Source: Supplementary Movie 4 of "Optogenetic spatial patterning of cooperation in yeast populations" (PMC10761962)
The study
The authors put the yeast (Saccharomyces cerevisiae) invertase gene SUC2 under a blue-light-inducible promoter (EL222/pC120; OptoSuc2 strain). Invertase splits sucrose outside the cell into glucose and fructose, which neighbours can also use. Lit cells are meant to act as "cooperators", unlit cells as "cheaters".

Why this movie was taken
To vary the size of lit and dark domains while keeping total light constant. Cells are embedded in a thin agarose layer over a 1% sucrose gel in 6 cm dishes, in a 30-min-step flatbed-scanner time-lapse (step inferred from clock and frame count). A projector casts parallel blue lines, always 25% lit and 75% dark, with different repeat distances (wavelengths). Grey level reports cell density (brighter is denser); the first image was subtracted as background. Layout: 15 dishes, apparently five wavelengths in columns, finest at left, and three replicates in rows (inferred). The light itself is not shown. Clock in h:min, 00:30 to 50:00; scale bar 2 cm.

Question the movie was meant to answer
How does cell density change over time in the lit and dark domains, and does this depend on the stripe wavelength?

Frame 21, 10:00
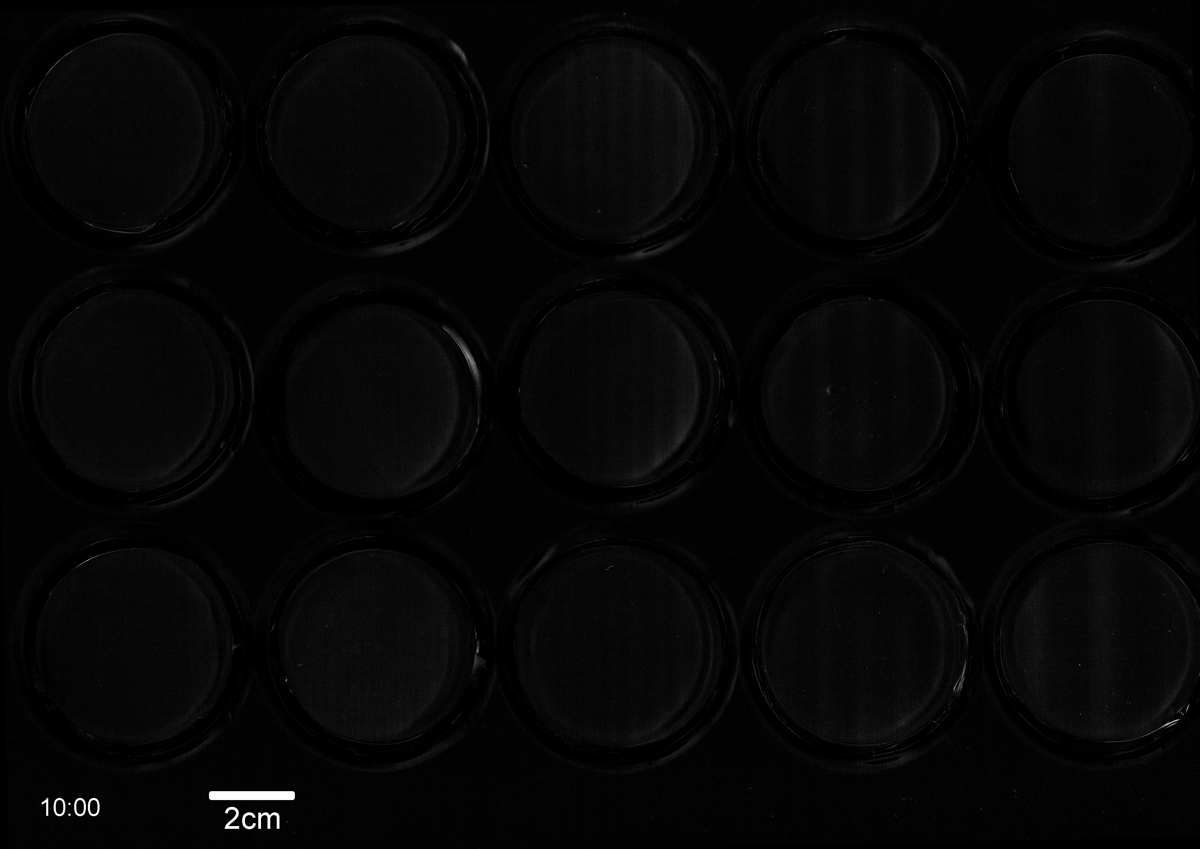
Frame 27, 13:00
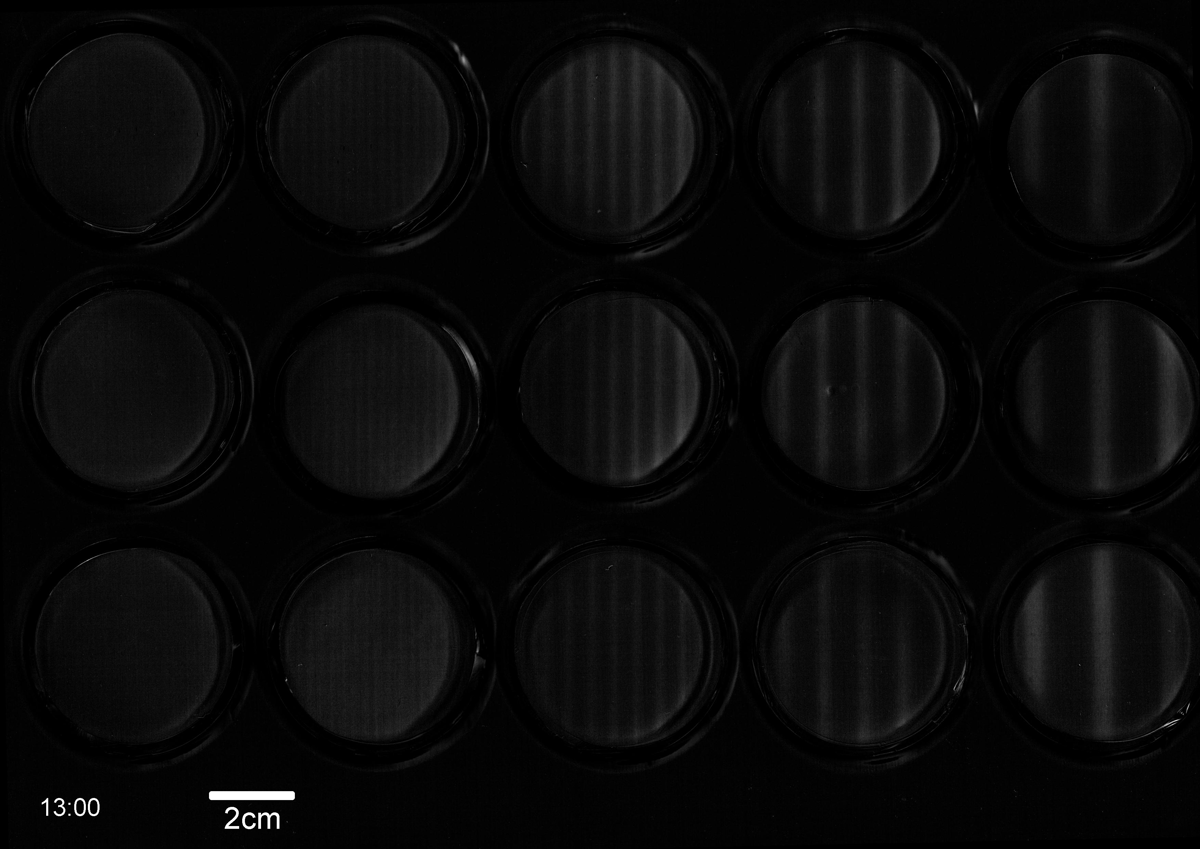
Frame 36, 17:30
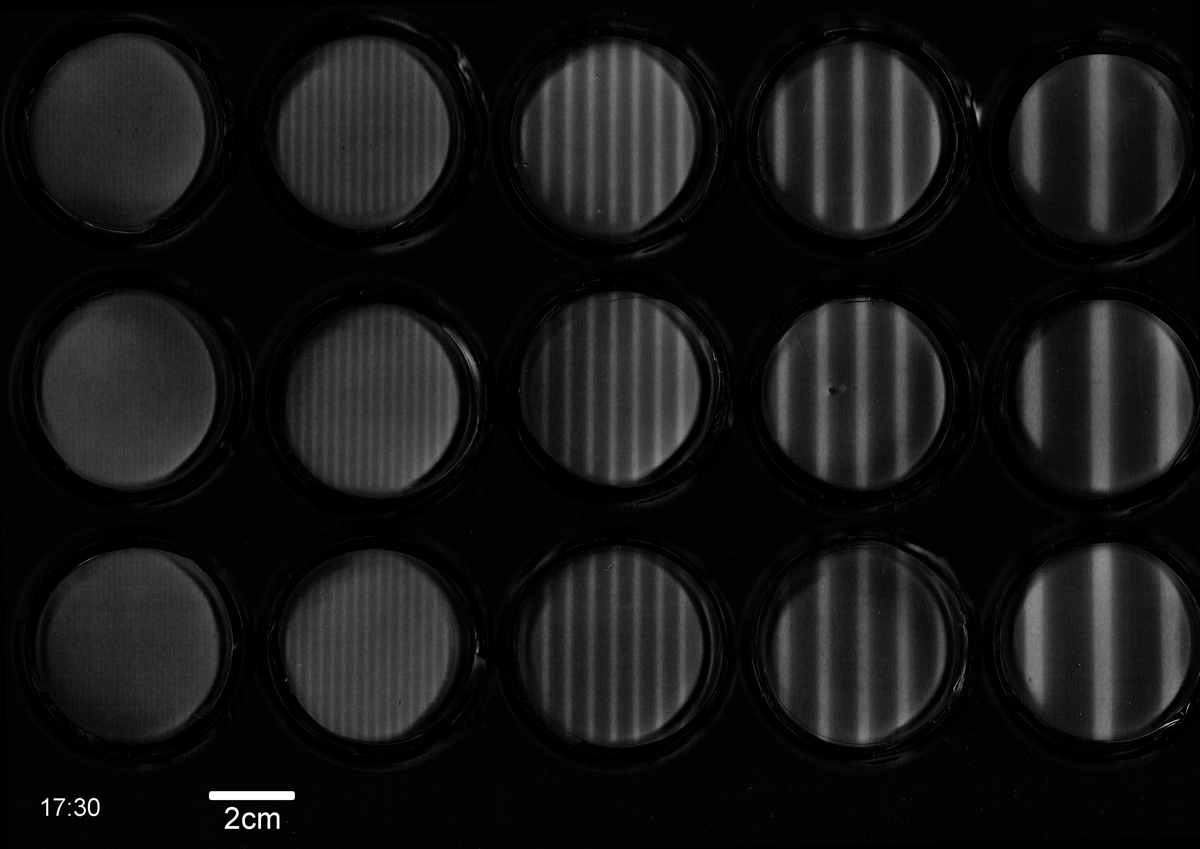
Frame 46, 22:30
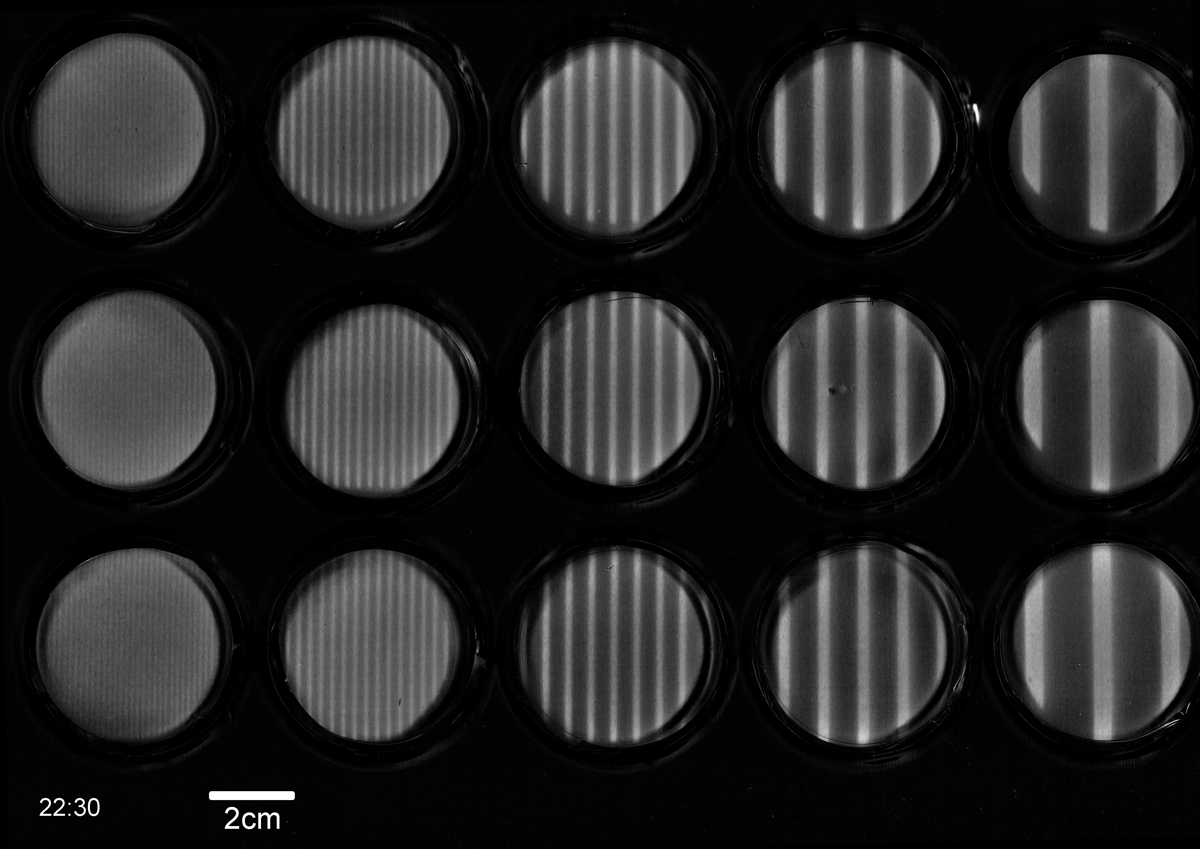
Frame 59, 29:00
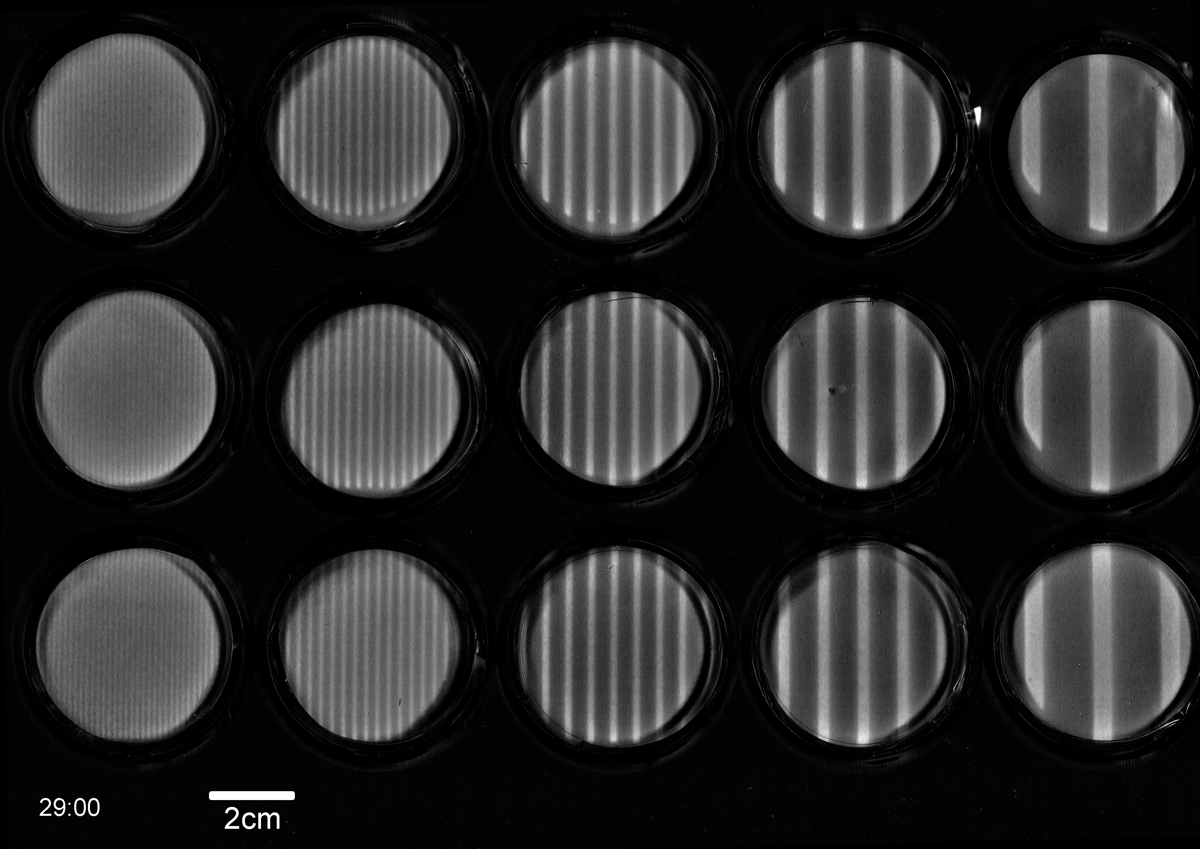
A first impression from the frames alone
Remote dark cells speed up just as the neighbouring cooperator bands stop growing. Seen: between about 17:30 and 22:30 the coarsest lit bands slow almost to a stop. Over the same hours the dark interiors go from near-black to even grey, roughly doubling, and they level off after about 26:00 (values from the notes). Flanks tend to lead interiors by an hour or two. Established: wall-held invertase keeps working after division stops, and hexose needs hours to cross several millimetres. Inference: arrested producers may turn from the main sugar consumers into net exporters, so cheaters far away gain most once cooperators stop for another reason, such as nitrogen or oxygen. Alternatives are simple diffusion delay, use of shared ethanol, slow SUC2 leak or scattered projector light. The repeated coincidence in time is what a plain diffusion delay does not obviously predict.

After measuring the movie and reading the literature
Distant unlit yeast slow, then surge late
In the coarsest-striped dishes, unlit yeast several millimetres from lit sugar-releasing bands grow slowly while the bands grow fastest and then surge as the bands run down, and in a second movie the surge comes later where the band stops later, but what causes it is not known.

The cause of this pattern is untested, and no model I ran reproduces it fully. The pattern itself is there. In all three coarsest dishes, and all six dark gaps, unlit cells grow slowly until about 18 h, then two to three times faster, peaking at 21.5-22.5 h and ending near 28 h, while the lit bands peak at 16-17.5 h and are nearly flat by 24 h. Growth per cell clearly dips and recovers in four of six gaps, so in those the surge is more than exponential growth catching the eye. The surge begins while the band is slowing, not after it has stopped. A small slowdown at 18 h is shared by all dishes. The second-coarsest dishes show little more than a shoulder.

The paper's Movie 3 offers a natural test, because lines of different width stop at different times. With 9.8 mm lines the band stops near 21 h and cells 8 mm away surge near 24 h; with 5.6 mm lines both come one scan, 2.5 h, later. This holds in six of six dishes. With 2.8 and 1.4 mm lines recovery is slower and starts before the band has stopped; with 0.35 mm there is no surge before 43 h. So a fixed clock is unlikely, but width, column position and total light change together, and part of the 9.8 mm dip appears at the same hour in the 0.35 mm dishes.

The idea that stopped bands become net sugar exporters is not favoured. Wide bands stop at lower density than narrow ones, as if starved of sucrose, and in the paper's equations band hexose drops about twenty-fold from 14 to 18 h. A late stage fed by leftover sucrose appears in the model if dark cells leak invertase and vanishes without leak. Yet the paper's dark controls grow too slowly, even SUC2-deleted cells grow nearly as much (Supp. Fig. 10b), and modelled remote growth does not shift with line width. Added spontaneous hydrolysis or diffusing enzyme did not help. The near-simultaneous trough at 4-12 mm leaves room for a shared nutrient or gas.

The paper plots growth over time only for a finer pattern (Fig. 7c) and does not report this timing. The nearest study, PMC8386412, already reported late cheater growth and a weak zone beside producers, with leucine competition. New here is the hour-scale slow spell and surge. Useful tests: suc2-delete cells in the gap, light off at 18 h, added leucine, vented dishes, sugar punches.

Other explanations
1. Growing band as temporary sink or inhibitor, by a shared diffusible nutrient or dish gas (~30%, untested). FOR: trough falls at or just after the band's fastest growth (9.8 mm: band 16.25, trough 18.75 h; 5.6 mm: 18.75, 21.25 h; 1.4 mm: band 28.75-31.25, trough mostly 28.75-33.75 h) and is near-simultaneous at 4-12 mm within the 2.5 h step, hard for diffusion over 12 mm. PMC8386412 shows leucine competition around producers. AGAINST: no measurement of nutrient or gas; recovery spreads outward (1.5e8 crossed at 20-22 h at 2 mm, 26-30.5 h at 14 mm); the 9.8 mm dip coincides with a small dip in 0.35 mm dishes at 18.75 h (3.7->2.5 v 5.8->2.5e6/h at 8 mm), so part is common to the run.
2. Reader's version, bands arrested by another limit become net exporters (~12%). FOR: the surge follows the band's clock in 6/6 dishes (9.8 and 5.6 mm lines); imposed arrest without leak can give a second interior rise. AGAINST: that rise comes at 31.5 h with band and gap both ending at 3.5e8, unlike the data; arrest looks sugar-limited; with 2.8 and 1.4 mm lines recovery begins before the band reaches quarter rate.
3. Plain hexose delay alone (~5%): zero-leak model has no second stage.
4. Ethanol (~4%): second-stage rate 0.14-0.18/h seems fast and fully lit dishes stay flat, but ethanol was not measured.
5. Stray light, scanner or common-clock effect as whole cause (~4%): flat background and early dark growth not ordered by line width speak against.
Remainder (~10%): something not listed.

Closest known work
Nearest: PMC8386412 (opened, Results section read; Moreno Morales 2021). Same: light-made SUC2 producers on a lawn; few cheaters at day 4, many at day 7; weak zone beside producers, denser farther out; explained by hexose diffusion plus leucine competition, with leucine plates; late dark growth in liquid put down to leak. Left as new here: hour-scale timing, a slow spell then surge, and its shift with the time the band stops in 9.8 v 5.6 mm lines.
PMC10761962 (opened; source): same dishes and a diffusion model with leak; no two-stage dark growth described.
PMC8579308 (opened, passages): E. coli alanine cross-feeding over tens of microns; different mechanism and scale.
PMC10846273, PMC3153487, PMC4285311: search openings only, not opened; no claim made on their contents beyond that.

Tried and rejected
Went against or not usable: Spearman 0.66, p 0.02 is not relied on, since 2.8 and 1.4 mm picks include dishes without a real trough and replicates share a width. The strict detector finds no pause at all three distances in 9.8 mm r3 and in 5.6 mm dishes at some distances, and misses 2/3 of 2.8 mm dishes at 8 mm. The 9.8 v 5.6 mm shift is one scan step (2.5 h), and width is tied to column position and total light. Remote end density exceeds near-flank density in 3/3 dishes with 9.8 mm lines (final grey 77-95 at 12-14 mm v 68-78 at 2-6 mm), but less consistently with 5.6 mm, and the outer points lie near the dish or image edge, so my earlier argument that remote cells must have used local sugar is only suggestive. Bump at 46-51 h in 0.35 mm dishes falls at one clock time; not interpreted. Cap 9.5e11 was too high; replaced in a check. Slow hydrolysis and free-enzyme variants failed to give the surge.

